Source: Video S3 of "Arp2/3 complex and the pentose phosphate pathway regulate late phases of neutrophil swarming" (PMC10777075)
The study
The authors adapt a swarming-on-a-chip platform, with circular patterns of heat-killed Staphylococcus aureus (HKSA) particles printed on thin coverslips, for confocal microscopy of living neutrophils. They use it to look at subcellular structures and to test inhibitors of actin regulation and metabolism.

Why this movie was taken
It is part of the basic description of the imaging setup. Untreated primary mouse bone-marrow neutrophils express Lifeact-GFP, which labels filamentous actin; its intensity is shown as a 'glow' heatmap (dark red to bright yellow/white). HKSA particles are cyan. The movie opens with a title card. First part: time-lapse projection of a z stack (16 slices, 9 µm deep), 1.4 frames/min (about 43 s apart), time as min:s. Second part: a box-shaped 3D volume shown twice side by side, with a yellow-framed slicer; the caption gives an x-y slicer (1.2 µm per section) and a y-z slicer (1.23 µm per section). Movement there may reflect the slicer rather than time. No scale bar length is stated for the movie.

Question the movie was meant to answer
How are the neutrophils arranged relative to the particle pattern over time, and what can be made out of individual cells in projections compared with single optical sections?

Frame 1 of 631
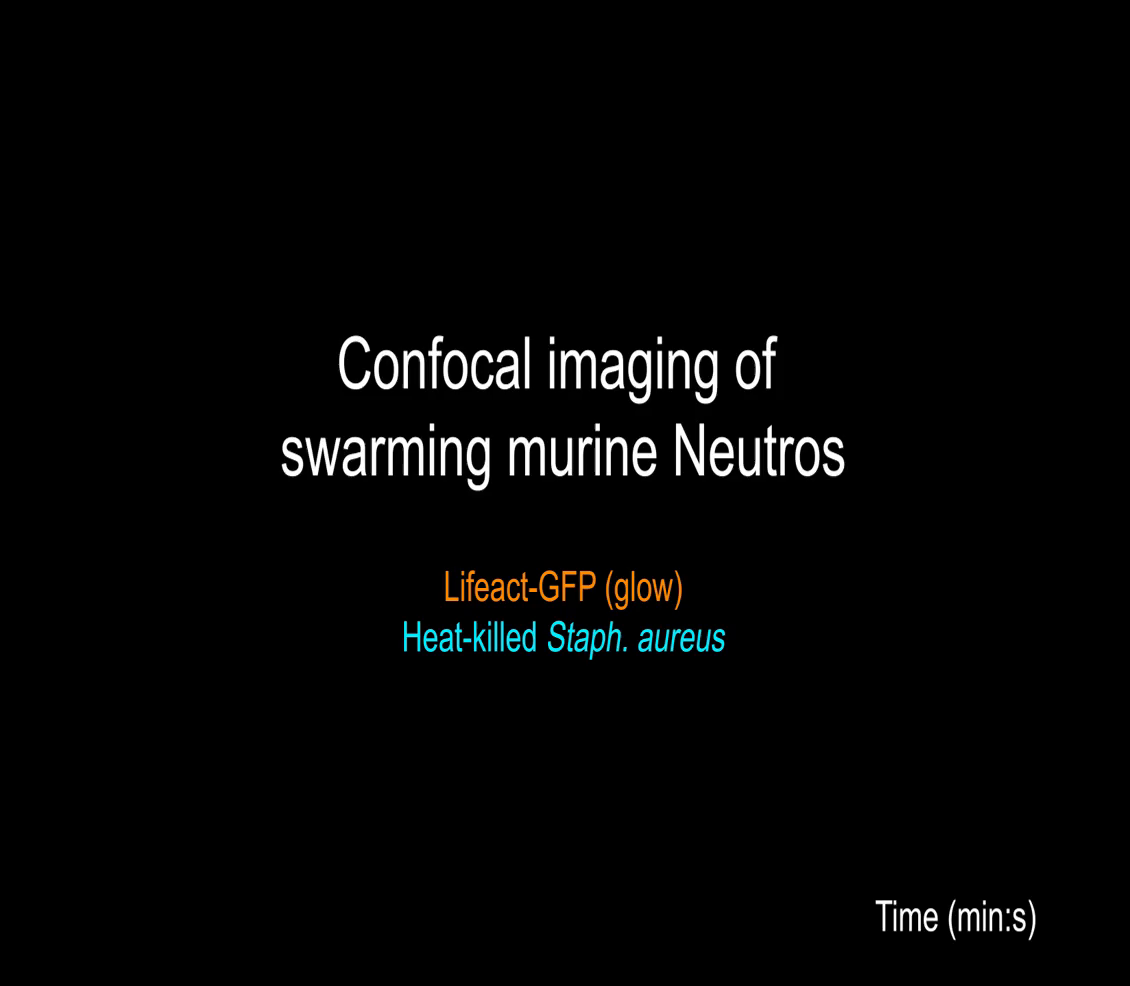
The system is a population of primary mouse bone-marrow neutrophils facing a printed circular patch of heat-killed *S. aureus* that they cannot kill but can recognise, crawl onto and engulf. A migrating neutrophil pushes its front forward with branched actin built by Arp2/3 and retracts its rear by actomyosin contraction; the same actin machinery builds the phagocytic cup around a particle. In other work, neutrophils that contact such a target release leukotriene B4 and chemokines such as CXCL2, which recruit further neutrophils. This relay is what turns individual chemotaxis into a swarm, and receptor desensitisation through GRK2 helps to limit it in mice.

Lifeact-GFP binds filamentous actin, so its brightness should report where F-actin is concentrated, although cell overlap in a projection also adds signal. The bacteria supply a fixed reference for judging whether cells gather on the target, and optical sections should separate stacked cells and their cortices. No inhibitor is present, so this is baseline behaviour; Lifeact alone will not reveal the attractants.

No cells are visible yet: the frame is a title card naming the two labels, so the starting state of the neutrophils, including whether a cluster has already formed, cannot be judged.

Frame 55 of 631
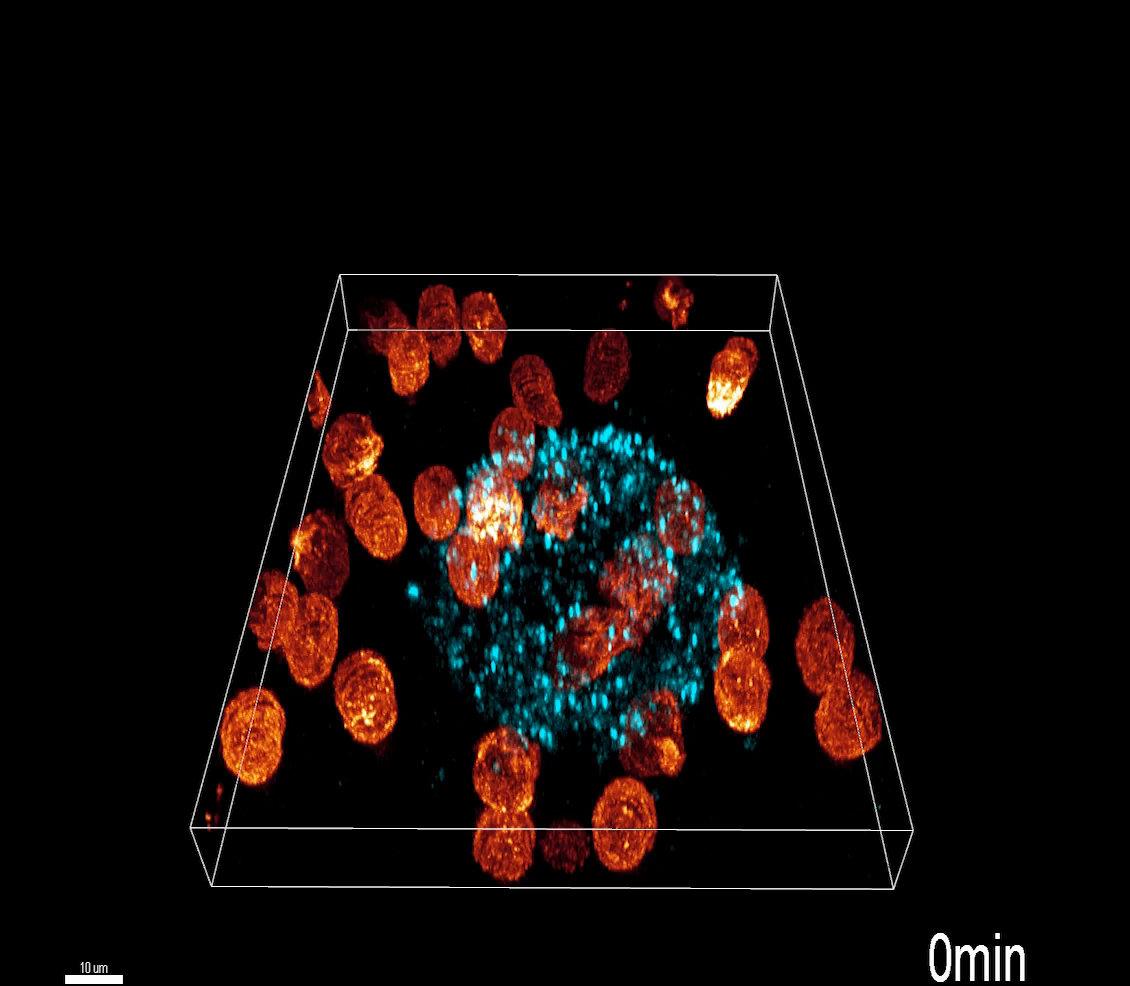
The neutrophils are still mostly a rounded, resting-like population at 0 min, before any swarm has formed, but the first encounters have already happened. About twenty cells lie scattered around the bacterial disc, while about a dozen already sit on it or touch its rim. Most are rounded, with fairly even F-actin at the surface, as expected for a cortex under tension without a committed front.

A few cells have broken that symmetry. One far from the disc and one on its outer side concentrate Lifeact-GFP at one end or in a side patch, probably local actin assembly, though a contracting rear would also be bright. The brightest cell touching the bacteria may be building phagocytic actin, while several on the disc are dimmer and more irregular, perhaps spreading on the particles. Bacterial signal overlapping cells does not show uptake, because this tilted projection merges depths. The first cells to contact the target are the likely sources of any later recruiting signal.

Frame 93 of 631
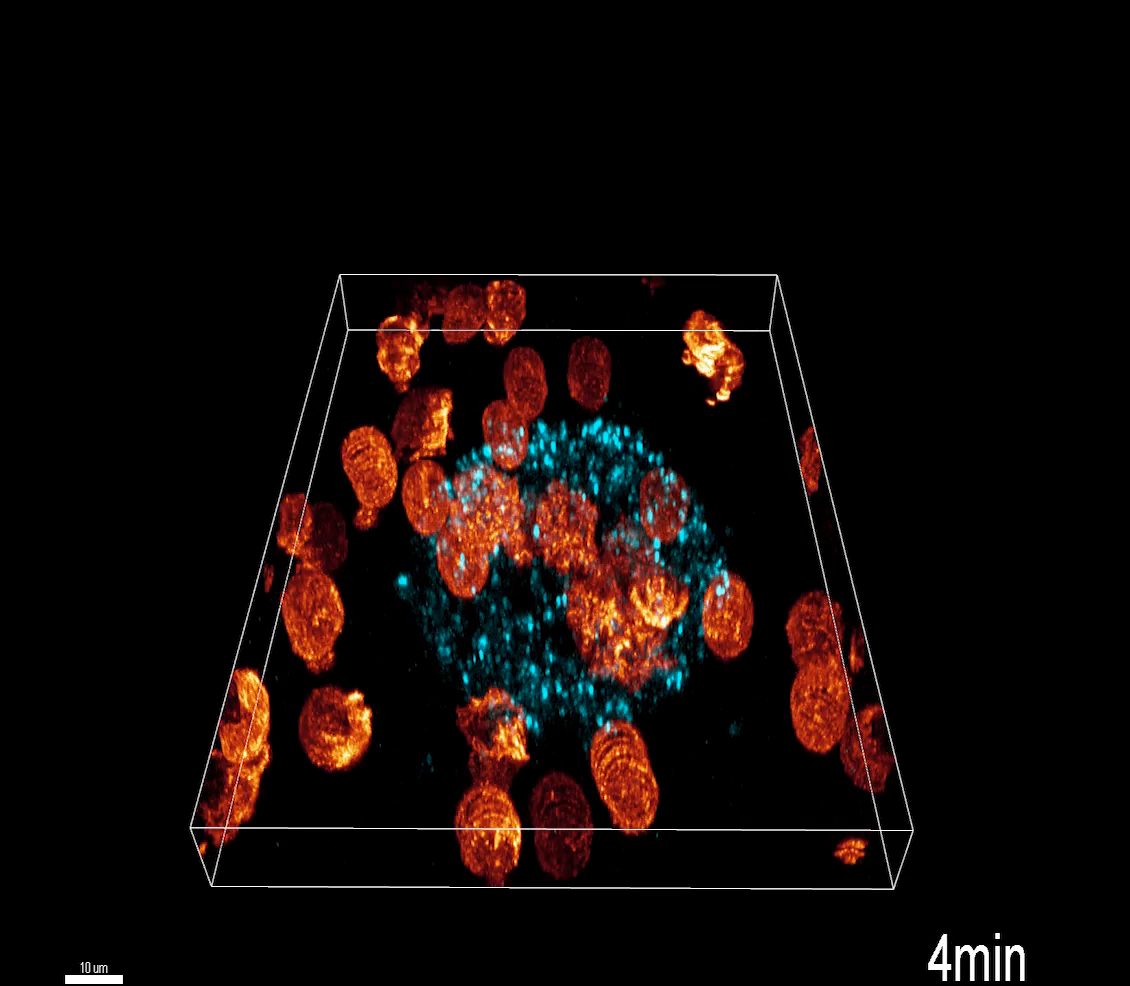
Neutrophils begin to collect on the target. Within 4 min, at least two cells from the rim beside the central pair crawl onto the bacteria and join it, making a compact group. The first stretches out, its dim body advancing over the particles while a bright F-actin tail stays outside, then draws the tail in. That supports the contracting-rear reading of some bright poles rather than a front. The second brightens, ruffles and moves inward, ending with bright F-actin partly encircling particle signal, perhaps a phagocytic cup.

Cells already on the disc spread. One briefly rounds up and brightens before flattening with a ragged edge, and the initially brightest cell dims, as a transient burst of actin assembly would, though uptake is unproven.

Recruitment is selective: several smooth, round cells touching the rim barely move, and the bright distant cell ruffles without approaching. Local contact or short-range attractant could explain this; a swarm-wide relay is not yet evident.

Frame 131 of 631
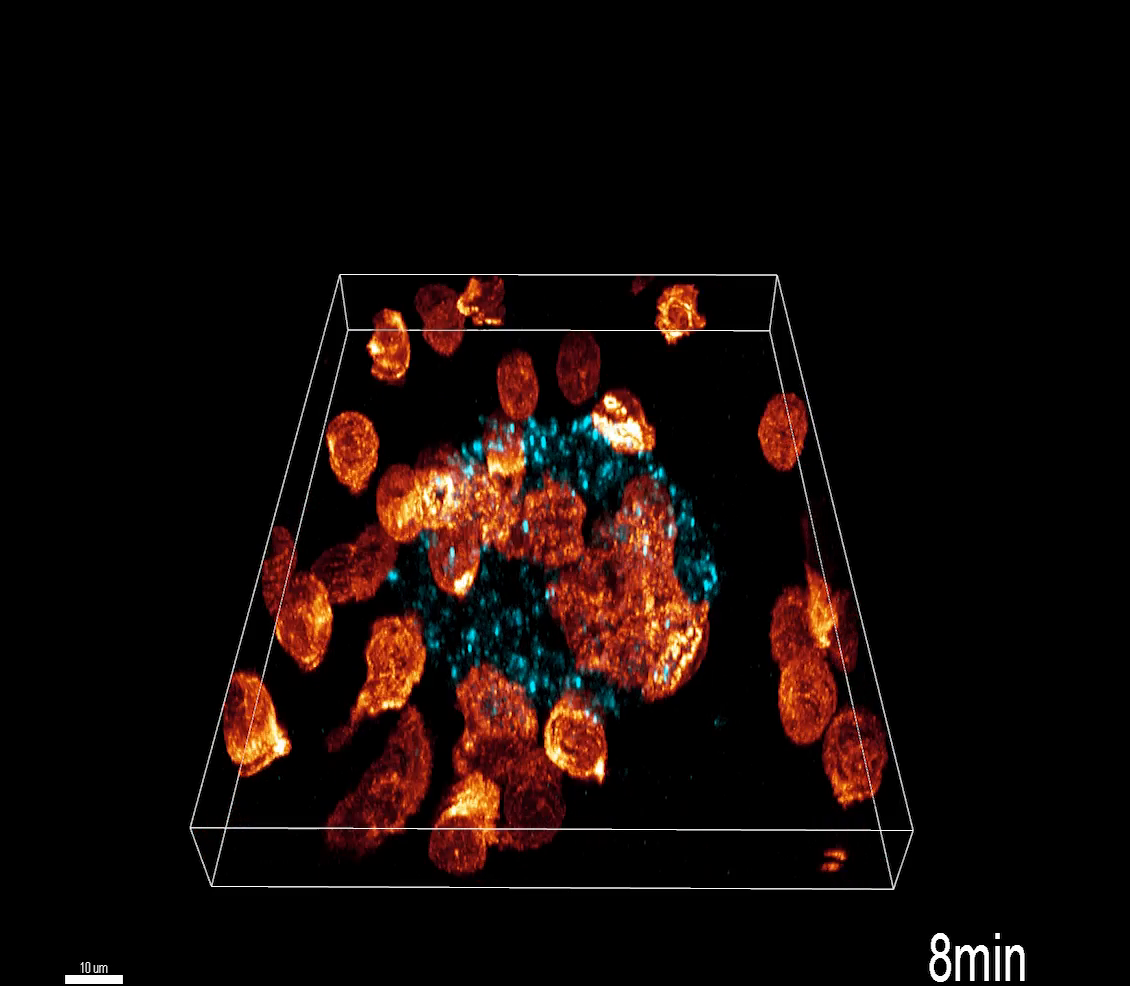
Recruitment now reaches beyond the rim, and neutrophils that looked quiescent are switching on. The bright distant cell, which had only ruffled, crosses to the disc edge between about 5 and 8 min. On the opposite side, the cell with the patch of F-actin elongates, then advances with a thin tail pointing away from the bacteria, and neighbouring dim cells also stretch out. Shared orientation toward the target suggests that they read a diffusible gradient, perhaps LTB4 from cells already there, though random motility plus capture could still contribute.

Smooth round cells are not inert: one beside the cluster and one on the disc each form an intense actin patch, then spread and join within about 2–3 min. A focal burst before spreading fits symmetry breaking at an adhesive or phagocytic contact. The enlarged cluster's interior stays comparatively dim while its newest arrival is bright, so strong actin assembly seems transient. Other round neighbours remain unpolarised, so activation is asynchronous.

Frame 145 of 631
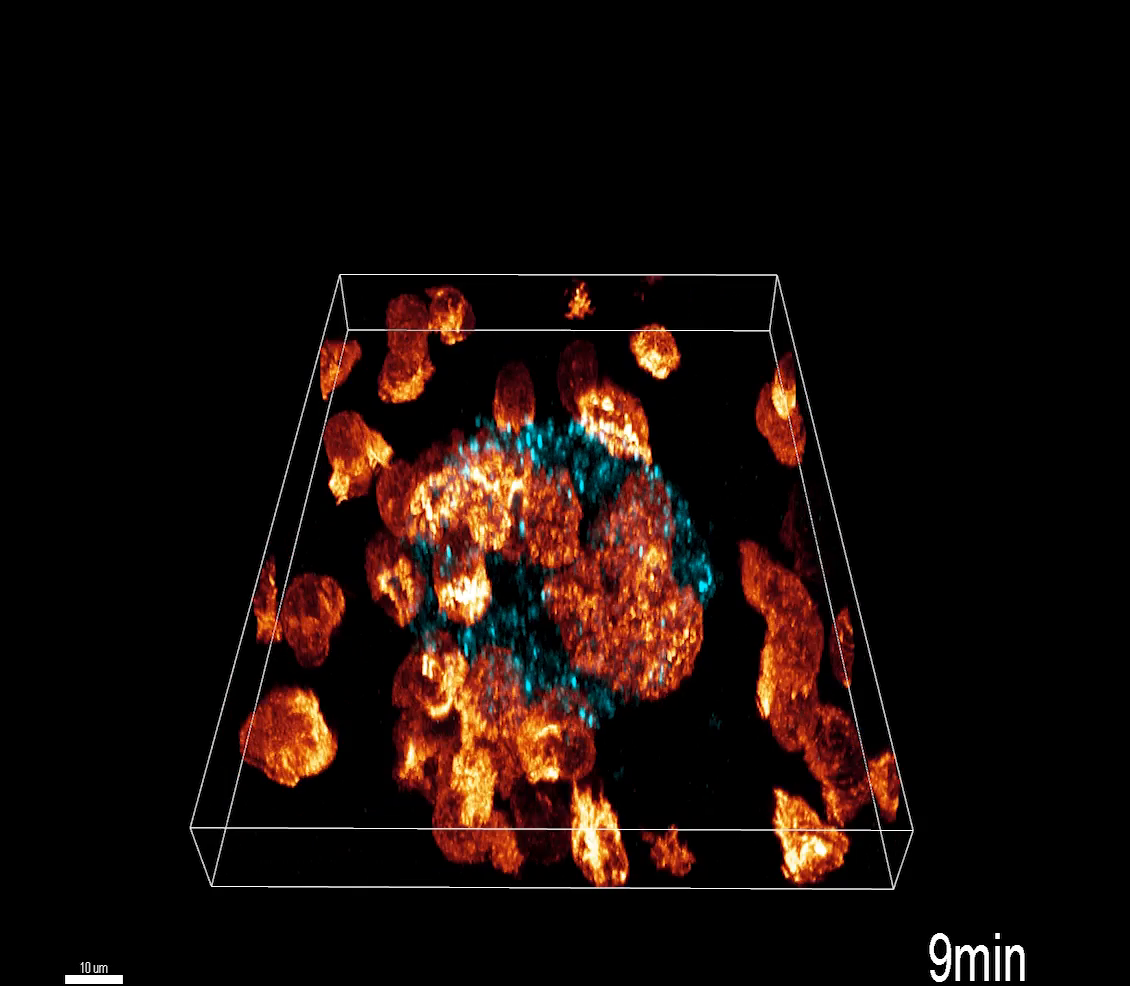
Recruitment becomes population-wide, as a relay amplifying the signal would predict. Within about a minute, several ragged, F-actin-rich neutrophils enter from the volume's edges, and cells on the near side of the disc pack into a second cluster at its rim. The tailed cell there draws in its tail and joins them, while followers press in behind. On one flank, previously separate cells elongate and line up in a stream that has not yet reached the bacteria. LTB4 from engaged cells probably drives this, but the movie cannot identify the attractant, and some entrants may simply be settling or wandering in.

Bright poles are not all rears: an outlying cell now has a broad F-actin-rich side facing the disc, and a cell on the particles expands its bright tip across the half facing uncovered bacteria, suggesting a protrusion or phagocytic actin. Meanwhile, the large cluster's latest arrival dims to match its neighbours, again suggesting a transient burst. Two smooth cells at the far rim remain largely unpolarised.

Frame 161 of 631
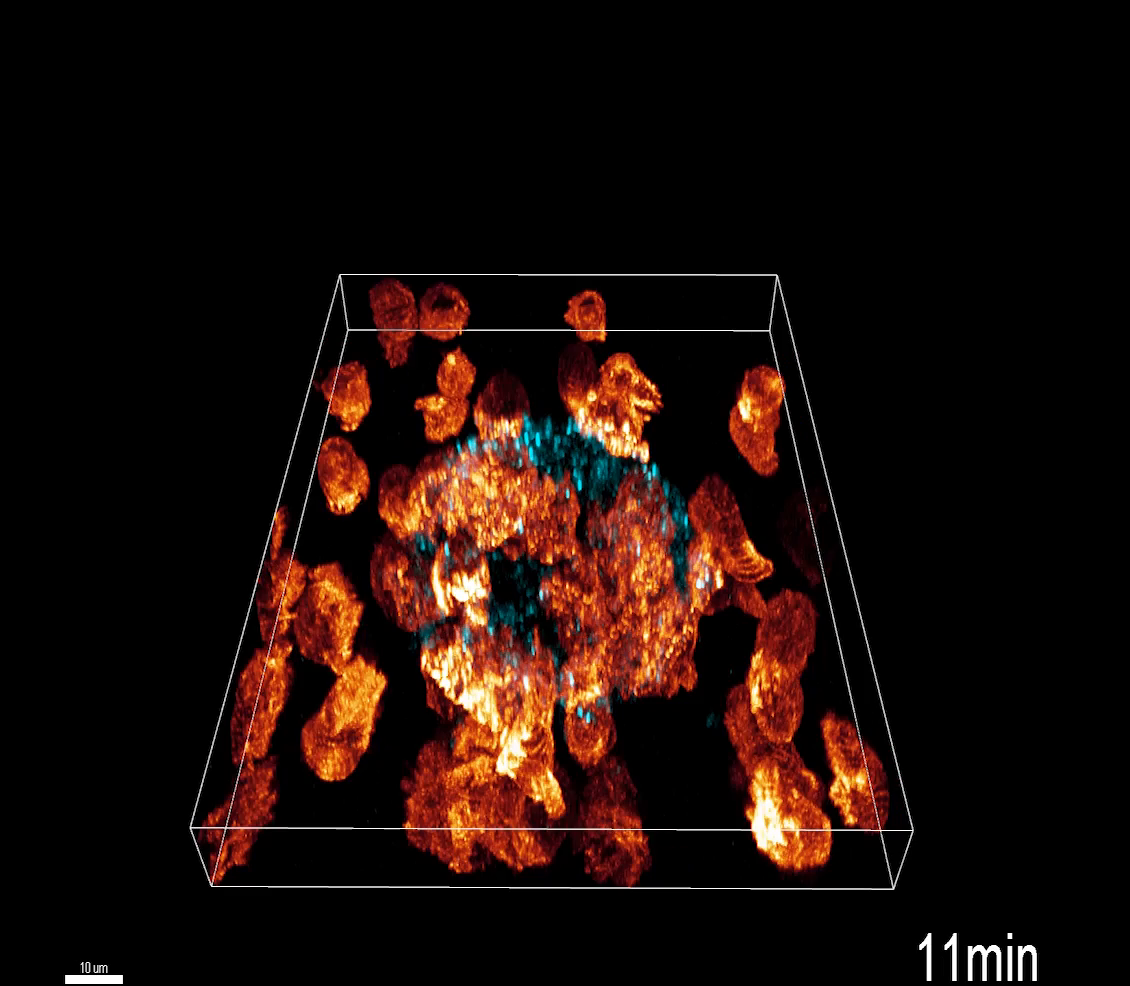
The swarm is closing over its target as recruits arrive faster than the first cells settle. The stream on one flank has made contact: its lead cell touches the particles by 10 min, and a minute later has F-actin concentrated at that contact, with a thin tail pointing away. Near-side neutrophils also push inward, so their cluster meets the large one and leaves only a central gap and far-side crescent of bacteria exposed. Covered particles may be merely hidden, not ingested.

The near-side cluster's outer margin becomes intensely F-actin-rich and narrows into a trailing projection, consistent with actomyosin pulling in rears while followers pack behind. The outlying cell elongates and moves closer to the disc, supporting its broad, actin-rich side as a front. One smooth far-rim cell now brightens where it meets bacteria, probably starting adhesion or a phagocytic cup; its smooth neighbour remains dim. The cell with the bright tip on the particles has stayed bright throughout, so not every actin build-up is a brief burst.

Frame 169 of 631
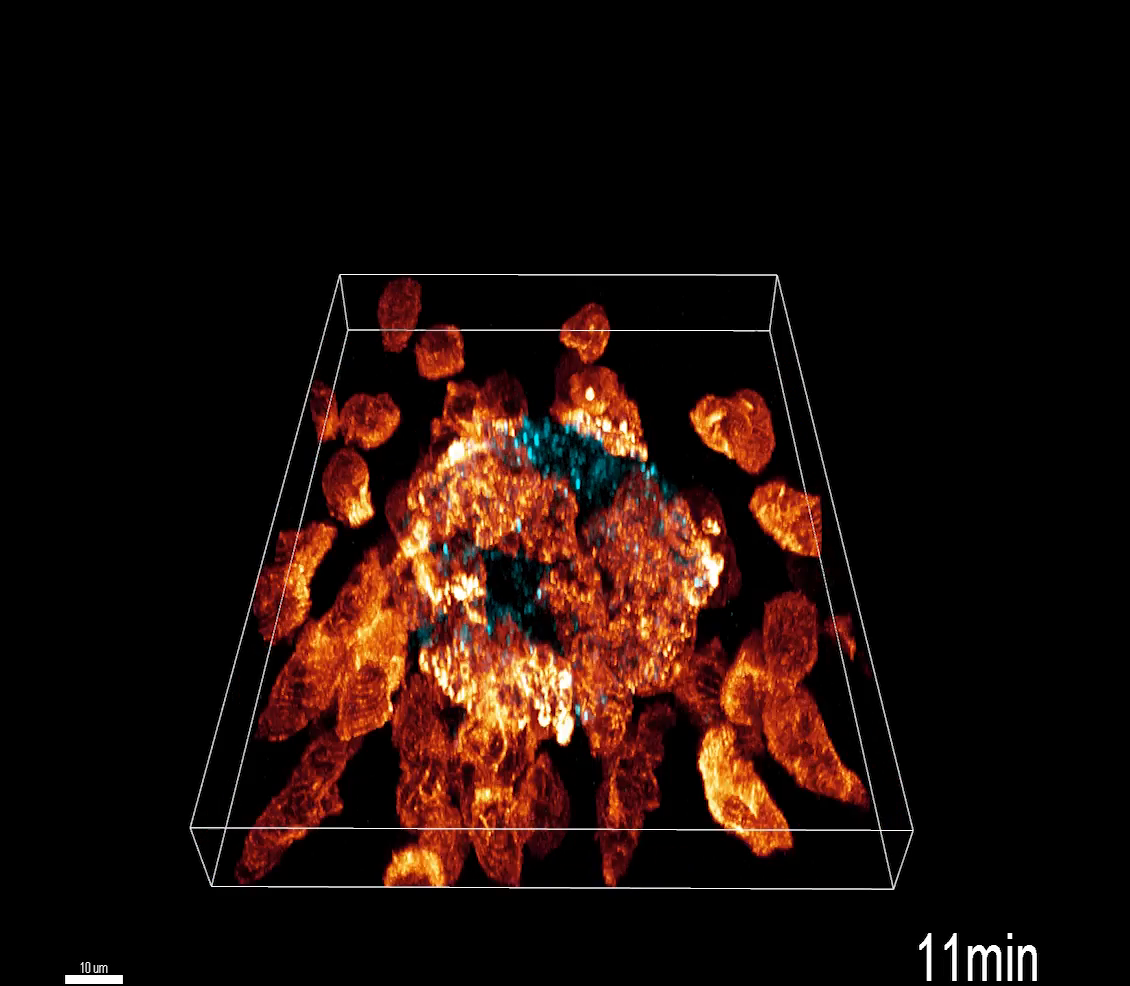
The approaching neutrophils polarise together, as cells reading one attractant source would. In less than a minute, many ragged or rounded cells on the near side and both flanks become spindles pointing at the disc, most with the narrow end outward. Tilted perspective exaggerates their fan-like layout, but these cells were rounder a moment ago, so the elongation is real. A steeper gradient, probably including LTB4 from the growing cluster, would explain the shared axis better than random wandering. On one flank, the outer cells close the gap and reach the cluster's edge. Several far-side cells stay compact, so the response is still uneven.

At the target, the near-side cluster pulls in its trailing projection, as rear contraction would. The intensely F-actin-rich knobs now along its outer edge sit where cells meet the bacteria, and at least one looks hollow, so they are more likely new phagocytic or adhesive contacts than contracting rears. The stream's lead cell also loses its tail while F-actin intensifies at its bacterial contact, probably the same kind of structure. The central gap and far crescent barely shrink, so most of the change is recruitment and packing at the margin rather than further coverage.

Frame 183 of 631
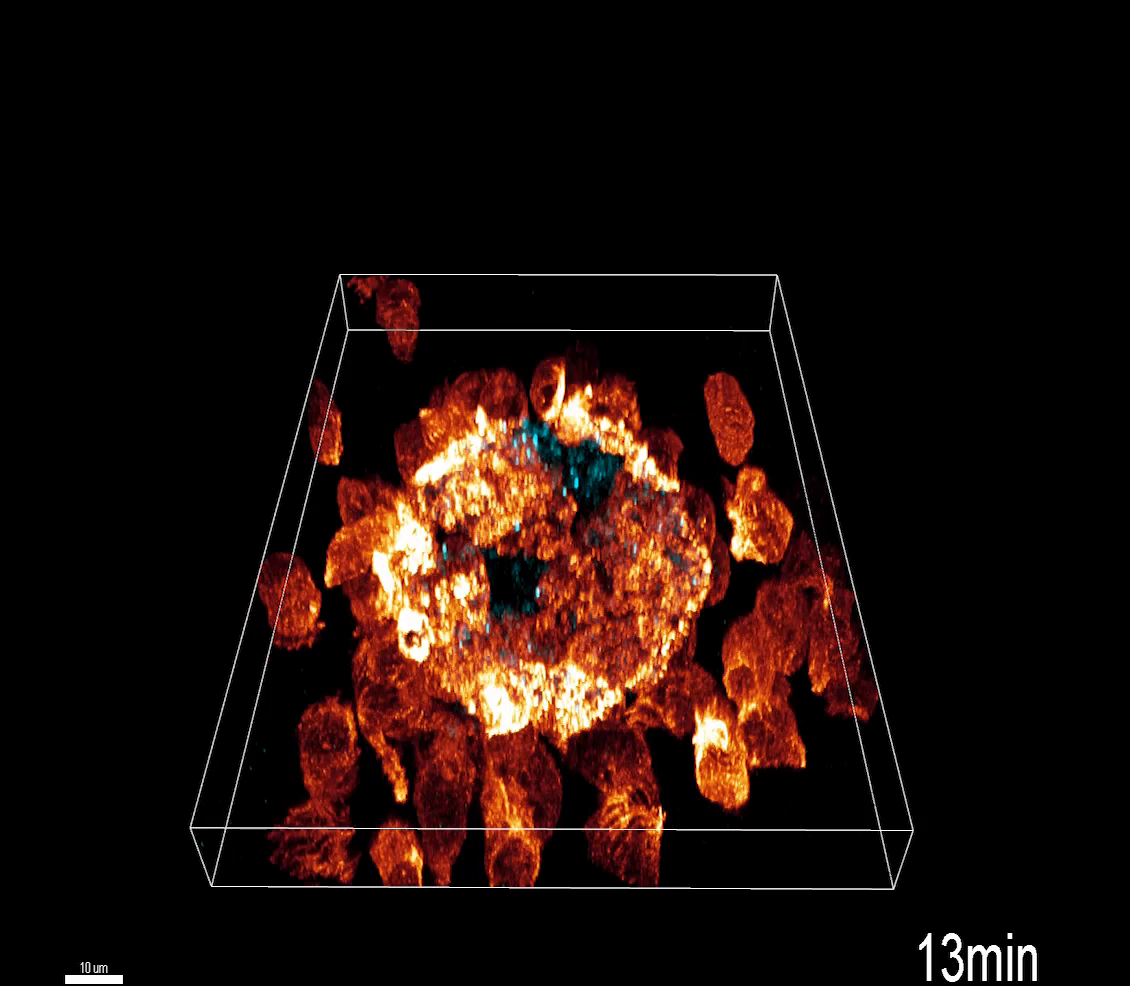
The swarm closes into a nearly continuous collar of neutrophils, with the strongest F-actin where arriving cells meet the bacterial disc. On the flank with the stream, several cells build an intense band at that contact within about a minute while their bodies stay dimmer outside. By 13 min part of the band forms a small ring around a dark centre, perhaps a phagocytic cup, though no particle is clearly visible inside. Far-side cells that had been separate also join and brighten along the edge, narrowing the exposed crescent; the central gap shrinks too. Contact with particles probably triggers adhesive or phagocytic actin assembly, although crowding and overlap add signal.

The near-side knobs broaden into a similar contact band, which supports reading them as engagement sites. Most near-side spindles have become broader or been replaced, so that shared elongation was brief. Fewer cells remain isolated on the far side, while others queue outside the collar on the near side and opposite flank, so recruitment continues.

